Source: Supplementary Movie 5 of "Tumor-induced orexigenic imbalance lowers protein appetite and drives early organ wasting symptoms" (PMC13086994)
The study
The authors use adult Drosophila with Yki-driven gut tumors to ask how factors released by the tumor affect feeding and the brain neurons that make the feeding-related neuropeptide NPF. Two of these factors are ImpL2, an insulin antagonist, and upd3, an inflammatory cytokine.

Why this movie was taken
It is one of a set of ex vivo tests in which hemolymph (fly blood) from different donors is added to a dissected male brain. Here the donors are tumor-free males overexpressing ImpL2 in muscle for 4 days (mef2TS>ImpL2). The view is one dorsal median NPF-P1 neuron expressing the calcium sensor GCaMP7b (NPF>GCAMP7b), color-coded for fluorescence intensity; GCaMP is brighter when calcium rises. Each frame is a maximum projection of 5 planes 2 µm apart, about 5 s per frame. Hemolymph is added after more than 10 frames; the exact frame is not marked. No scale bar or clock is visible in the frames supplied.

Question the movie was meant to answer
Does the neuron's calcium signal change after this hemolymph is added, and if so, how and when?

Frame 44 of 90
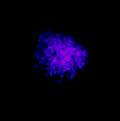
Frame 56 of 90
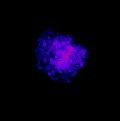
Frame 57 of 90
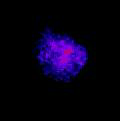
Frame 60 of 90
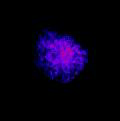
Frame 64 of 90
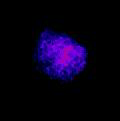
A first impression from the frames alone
Recovery stops at baseline, without the later rise seen with control blood. Seen here: the signal peaks near 96% at frame 74 and never exceeds its start. According to the notes, the companion control movies dip early and then pass baseline (about 120% and 153%), and upd3 donor blood gives about 190%. Inference: the distinctive effect of ImpL2 donor blood may be a missing late excitation, not the dip. ImpL2 binds insulin-like peptides, so normal blood could carry an insulin-dependent drive to this neuron that ImpL2 removes. The comparison rests on one cell per donor.

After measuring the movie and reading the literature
Late neuron excitation missing with ImpL2 blood
In the one cell filmed, adding blood from flies overproducing the insulin blocker ImpL2 was followed by slow dimming and a return only to about the starting brightness, without the later surge seen with control blood; the paper itself reports and plots this.

The deciding tests of the proposed insulin mechanism are missing: I found no insulin-receptor loss in NPF neurons, no peptide add-back and no buffer-only addition, and none can be run from these movies. What can be checked is the calcium signal.

There the reader is right for this one cell. The whole soma sinks to 0.67 of F0 at frame 40 and climbs to 0.98 at frame 73; no later frame passes F0. The bright core does reach 1.01-1.04. Control cells reach 1.23 and 1.56, an upd3 cell 2.01, while ImpL2+upd3 and Yki cells stay low. All five companion movies fit. Repeated frames, drift, saturation and clipping do not explain it.

Several measurements weaken it. The neuron was fading 1.1% per frame before addition, twice the controls' rate, with no step marking addition. If that is bleaching, the corrected late peak lies between 1.02 and 1.54 for unbleached floors of 0.9-0.5, though still below both controls. The display also appears to exaggerate changes: the plotted trace that best fits this cell dips only about -0.15 (matched by eye).

The result is in the paper. The text says ImpL2 hemolymph was sufficient to prevent excitation of NPF-P1 neurons, and Supplementary Fig. 3h and 3j plot it. Late signal exceeds baseline in 0 of 3 ImpL2 cells; this movie appears to show the single cell that recovers, while the others end near -0.18 and -0.32. All 3 matched controls overshoot at some time, but only 2 remain up. Counted by cell that is p=0.10 or 0.40, much weaker than the printed p<0.0001. One of 3 ImpL2+upd3 cells and about 2 of 5 Yki cells also end above zero.

'Missing rise, not the dip' is half right. ImpL2 alters the dip too: the fall is 90% complete at frame 16 in the control but at frame 35 here. Yet upd3 blood also gives a shallow mean dip and 3 of 3 cells end above baseline. In these few cells the lost rise follows ImpL2 and the reduced dip does not, which argues against a simple lost rebound. That is my inference from published plots.

Mechanism stays open. The authors note that ImpL2 sequesters insulin-like peptides; a reviewer asked for insulin-receptor tests in NPF neurons and received other experiments. Donor blood may also differ in nutrients or other hormones, and the paper elsewhere says insulin signaling represses NPF. The finding is ordinary: already reported, with a reasonable but untested mechanism attached.

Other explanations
1. Lost rebound: without sharp inhibition there is no post-inhibitory excitation. For: the authors' term for the control response, and ImpL2 cells lack the sharp dip. Against: upd3 cells, shallow mean dip, 3 of 3 end above baseline. About 0.2.
2. Bleaching, rundown or slow focus change masks a rise. For: M5 fades 1.1% per frame before addition, no step at addition, and plausible corrections lift its late peak to 1.02-1.54. Against: with those floors M5 still lies below M1 and M3, and 2 of 3 plotted ImpL2 cells end near -0.18 and -0.32. As a contributor in this cell 0.4; as the whole group difference 0.15.
3. Chance and cell variation. For: n=3 per donor, cell-level p=0.10-0.40; one control ends at zero; some Yki cells rise. Against: agreement of means with M6. About 0.2.
4. Indirect donor effect: 4 days of ImpL2 alters nutrients or other hormones in donor blood. Untested. About 0.35, not separable from the insulin reading.
5. Effect through upstream neurons or glia, not P1 itself. Untested; overlaps 4.

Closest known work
PMC13086994 (opened): same result, same movie, plotted with n=3. Left as new: only the remark that dip and rise separate across donors, and an untested insulin mechanism.
PMC13596182 (opened, passages): functional separation of NPF cell types; calcium is recorded in dopamine neurons; no hemolymph or ImpL2 in the passages read.
Not opened, abstracts only: PMC7898663 (glioma ImpL2 harms neighbouring neurons; no acute calcium in abstract), PMC5369665 (fat-derived BH4 acts through NPF neurons; different factor), PMC8089096 (circulating glucose activates brain neurons upstream of insulin cells; an indirect route).
PMC5235317 and PMC1201572 (tried; not in the open collection).

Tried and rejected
Colour inversion checked with RGB sum and red channel: M5 late maximum 0.97 and 0.95, controls 1.11-1.18 and 1.31-1.63. Mask and F0 windows: M5 peak 0.96-1.04. Bleaching-style correction: M5 does pass baseline at every floor tried, though below both controls for floors 0.5-0.9; this went against 'never exceeds'. Cell-level Fisher tests: ImpL2 versus its own control not significant (0.10 or 0.40), Yki 2/5 versus control 5/5 0.167. Addition step in M5: not locatable (broken line at 22, flat-then-exponential at 5). Repeated frames, saturation, drift: not the cause. A check stopped before Movie 6, which was measured in checks.

